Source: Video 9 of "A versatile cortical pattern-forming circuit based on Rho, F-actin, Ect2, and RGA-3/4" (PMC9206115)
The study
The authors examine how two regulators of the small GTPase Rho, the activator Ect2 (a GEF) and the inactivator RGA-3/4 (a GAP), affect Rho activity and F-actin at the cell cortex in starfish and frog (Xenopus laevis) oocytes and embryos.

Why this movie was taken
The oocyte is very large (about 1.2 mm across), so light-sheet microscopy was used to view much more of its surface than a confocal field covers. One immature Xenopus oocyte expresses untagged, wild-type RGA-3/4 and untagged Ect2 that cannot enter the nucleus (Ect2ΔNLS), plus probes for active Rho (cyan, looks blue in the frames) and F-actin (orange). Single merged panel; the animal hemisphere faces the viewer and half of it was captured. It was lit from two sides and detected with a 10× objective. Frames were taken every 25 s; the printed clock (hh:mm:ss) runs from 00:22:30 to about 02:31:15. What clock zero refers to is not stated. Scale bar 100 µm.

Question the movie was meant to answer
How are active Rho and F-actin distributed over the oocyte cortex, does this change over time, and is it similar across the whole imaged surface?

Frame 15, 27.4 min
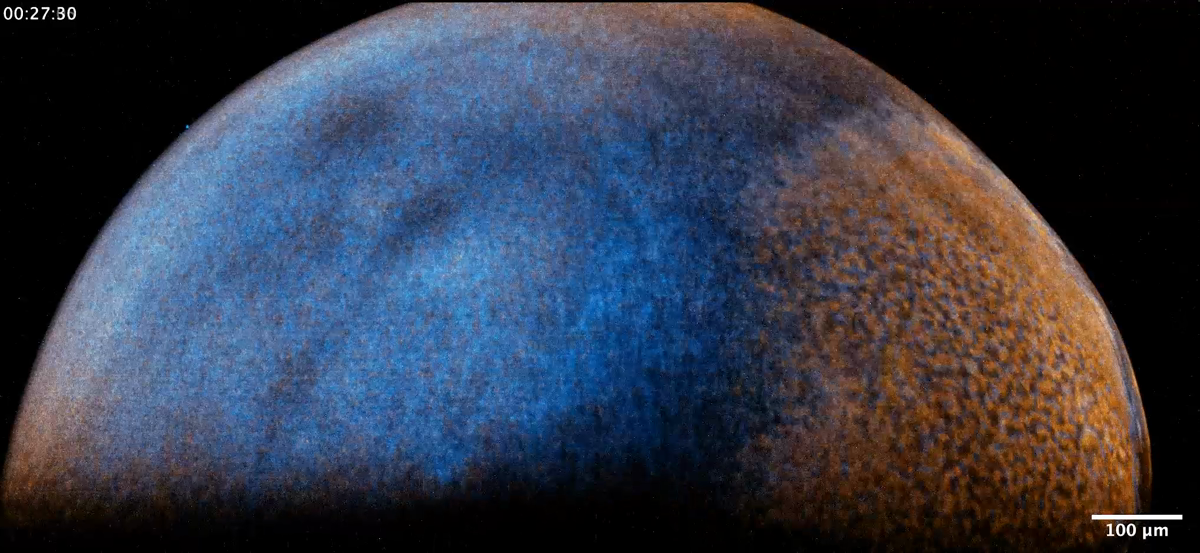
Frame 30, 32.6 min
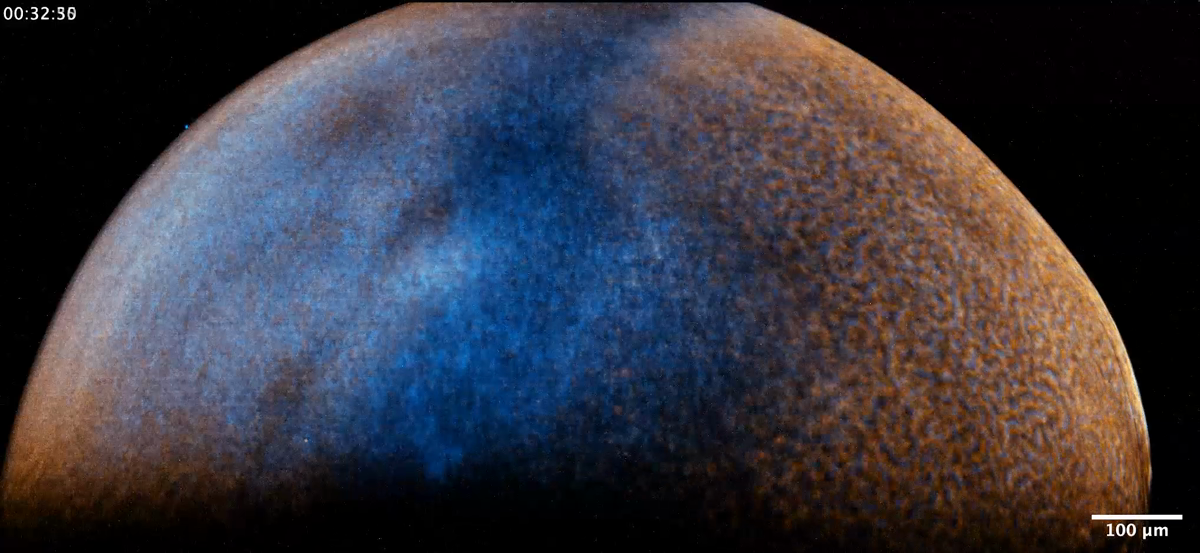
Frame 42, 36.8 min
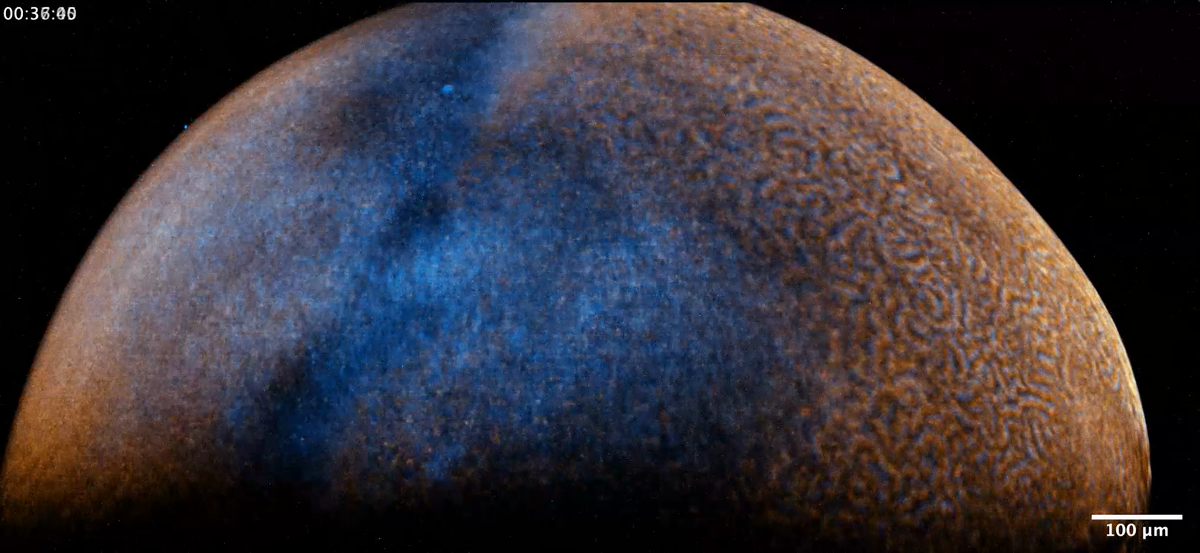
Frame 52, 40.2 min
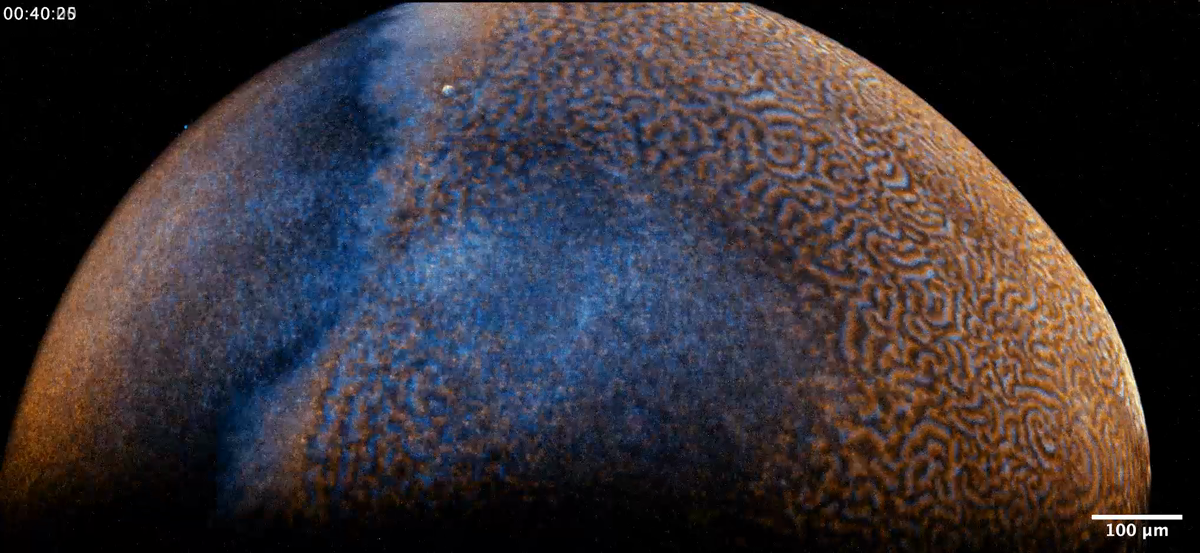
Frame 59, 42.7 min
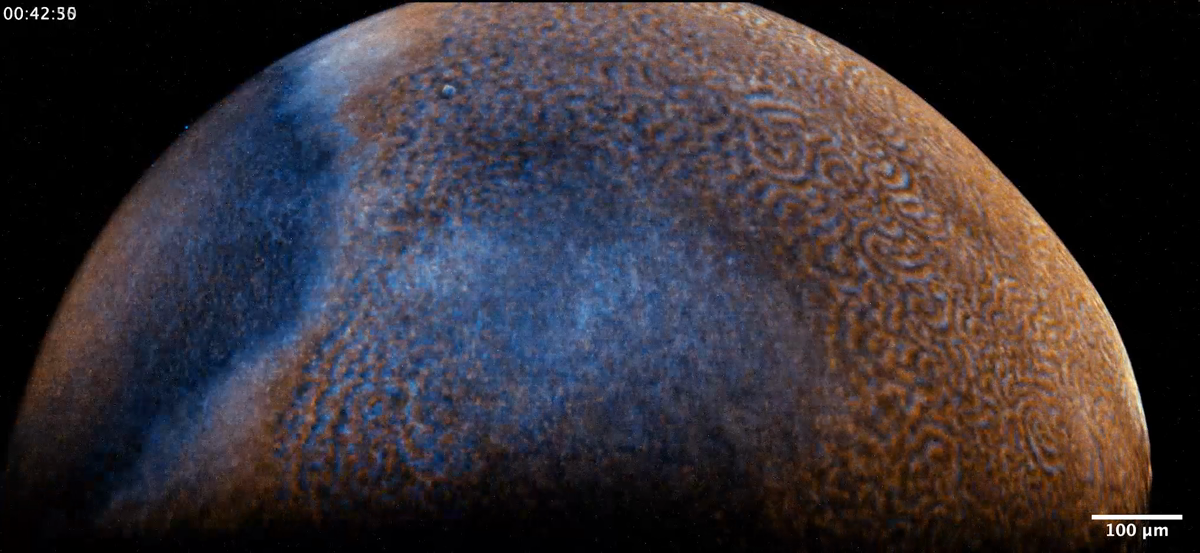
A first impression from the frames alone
The front's fast-slow-fast speed might reflect a signal crossing the cytoplasm rather than a cortical relay. Seen: the front runs above 1 µm/s at first, about 0.4-0.5 µm/s near 40 min and about 1 µm/s at the end, closing as a shrinking island on the flank opposite its start. Later Rho waves travel only about 0.1-0.2 µm/s. Established geometry: a front crossing the interior of a sphere meets the surface at high apparent speed at entry and exit and at its slowest in between. Inference: a cytoplasmic trigger wave (Cdk1 activity is one candidate) arriving beneath the cortex could give this profile, a fixed clearing-ignition sequence, and a front unrelated to Rho-wave speed. Projected speed also seems to vary, so geometry alone would not account for everything.

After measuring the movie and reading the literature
One-time activation front crosses frog oocyte, fast-slow-fast
In the one frog oocyte filmed, a single front that clears and then switches on Rho and actin crosses the visible surface in about 24 minutes, fast, then slow, then fast; its path does not fit one simple signal crossing the cell interior, and what drives it was not tested.

What drives this front was not tested, and only one front in one oocyte was seen. No interior reporter, inhibitor or cortical barrier was used, and the other three frog movies opened do not capture onset.

What is seen is clear. Before the oocyte settles into Rho and actin waves, F-actin and Rho signal fade and then rise in a sweep across the visible surface. It starts near the right flank at 23.4 min, and the last visible patch near the left limb ignites at 47.4 min. The first reader's speeds hold: on a reconstructed sphere the front runs at about 2.0 µm/s, slows to about 0.5 near 40 min and ends at about 1.35. Later waves travel at 0.13-0.21 µm/s in 19 of 20 samples. On the flanks Rho leads F-actin by about 30 s, as in later waves; in the centre a Rho pulse is mostly undetectable. The clearing-to-ignition delay is roughly constant only on the left and centre.

Does the profile mean a signal crossed the cytoplasm? Some evidence favours it. Plane waves fit better than surface waves with one source (held-out error 1.22 against 1.53 min) and with two (0.93 against 1.12). Other evidence rejects a single such wave. It should end opposite its start, but the visible start and end are 107-115° apart. Arrival on the left peaks about 28° above the field bottom in every band tested, whereas simulated single waves from the observed origin fall steadily. Speed times sinθ varies about two-fold. A single constant-speed surface wave fails the end-point tests too. A second origin on the hidden half would rescue either idea but cannot be seen.

Fast-slow-fast is a weak clue, because any smooth map of start times looks fast near its earliest and latest points. A free smooth map predicts held-out regions best (0.49 min), which shows uneven timing but not its cause. I lean, at about 40%, to regions crossing threshold at different times as new Ect2 and RGA-3/4 accumulate; Methods describe same-day injection. Against this, front speed does not track local Rho-pulse strength consistently.

The passages and figures read do not describe this onset; Fig. 4 F shows a later still. The nearest precedent is the starfish surface contraction wave guided by Cdk1. What remains new is the front and its arrival map; the cause is open.

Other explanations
A) Signal through the cytoplasm (the reader's idea). One isotropic interior wave: about 5%. Any cytoplasmic signal, including several entries or uneven speed: about 30% in all.
FOR: planes beat surface waves in every like-for-like whole-surface test: one source 1.24 v 1.49 min, held-out 1.22 v 1.53, two sources 0.93 v 1.12. On the right half alone, 0.43 v 0.72 min. Near the origin a source below the surface fits marginally best. The best two-source fit puts a second origin below the field of view, which is unseen.
AGAINST one wave: (i) it must end at the antipode; first and last visible points are 107-115° apart, though the true last point may be hidden. (ii) On the left, arrival rises to a maximum about 28° above the field bottom and then falls, in all 3 inner bands (r 0.80-0.95) and near the limb (24-40°); simulated plane and surface waves from the observed origin fall steadily. (iii) v·sinθ should be constant; it is 0.44, 0.70, 0.89, 0.59, 0.58, 0.53, 0.53, 0.97, 0.99 µm/s. (iv) A plane fitted on the right half mispredicts the left by 3.1 min (surface 3.4); fitted on the left, 8.2 (surface 2.7). Changing depth scale does not help (1.24 min at 0.6-1.0).
The oocyte is described as arrested in an interphase-like state, which weighs against Cdk1.

B) Relay along the cortex: constant speed from one point is rejected by the same end-point and speed tests (held-out 1.53 min). Uneven cortex or a second front from the hidden side: about 25%. Cone, plane and interior-source fits near the origin cannot be separated (0.25-0.36 min rms; exponent 1.3-1.9).

C) Imaging artefact: about 5%. The profile survives correction onto the sphere; blending cannot make a multi-minute profile. Depth capture near the limb is unverified.

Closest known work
NEAREST, passages read: PMC5636809 (Bischof 2017). In starfish oocytes a band of RhoA-driven contraction crosses the surface following a cytoplasmic cdk1-cyclinB threshold, and the authors argue it is not a trigger wave. It cites Rankin & Kirschner 1997 and Pérez-Mongiovi 1998 for related ideas in Xenopus (neither opened). Same: one-time Rho front, possible cytoplasmic timing. Differs: cell-cycle transition, vegetal-to-animal axis, measured gradient; here an arrested oocyte, flank-to-flank path, no reporter. So a cytoplasmic cause would be a new case of a known kind.
LEFT AS NEW: the onset front itself, its speed profile and its arrival map in one Ect2ΔNLS + RGA-3/4 oocyte.
PMC11237086 (passages read): trigger waves in extract, no cortex. PMC8484676 (passages read): starfish Rho wave domains after a low-activity stage; no cell-crossing onset front in the passages read. PMC9206115: the source. PMC7755385, PMC7314552, PMC4905281: abstracts only. Swider 2022 not found by search, not checked.

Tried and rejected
Projection as cause of the speed profile: rejected; correction makes both ends faster. One constant-speed surface, chord, interior-point or plane wave: 1.2-1.7 min structured residuals. Two-source versions: better but still 0.93-1.12 min held-out. Shape of arrival times near the start to separate relay from plane: not decisive; an early reading of the near-linear distance-time plot as proof of relay was dropped. Speed set by pre-front intensity or Rho-pulse strength: inconsistent within zones. Repeat in other movies: no onset captured.

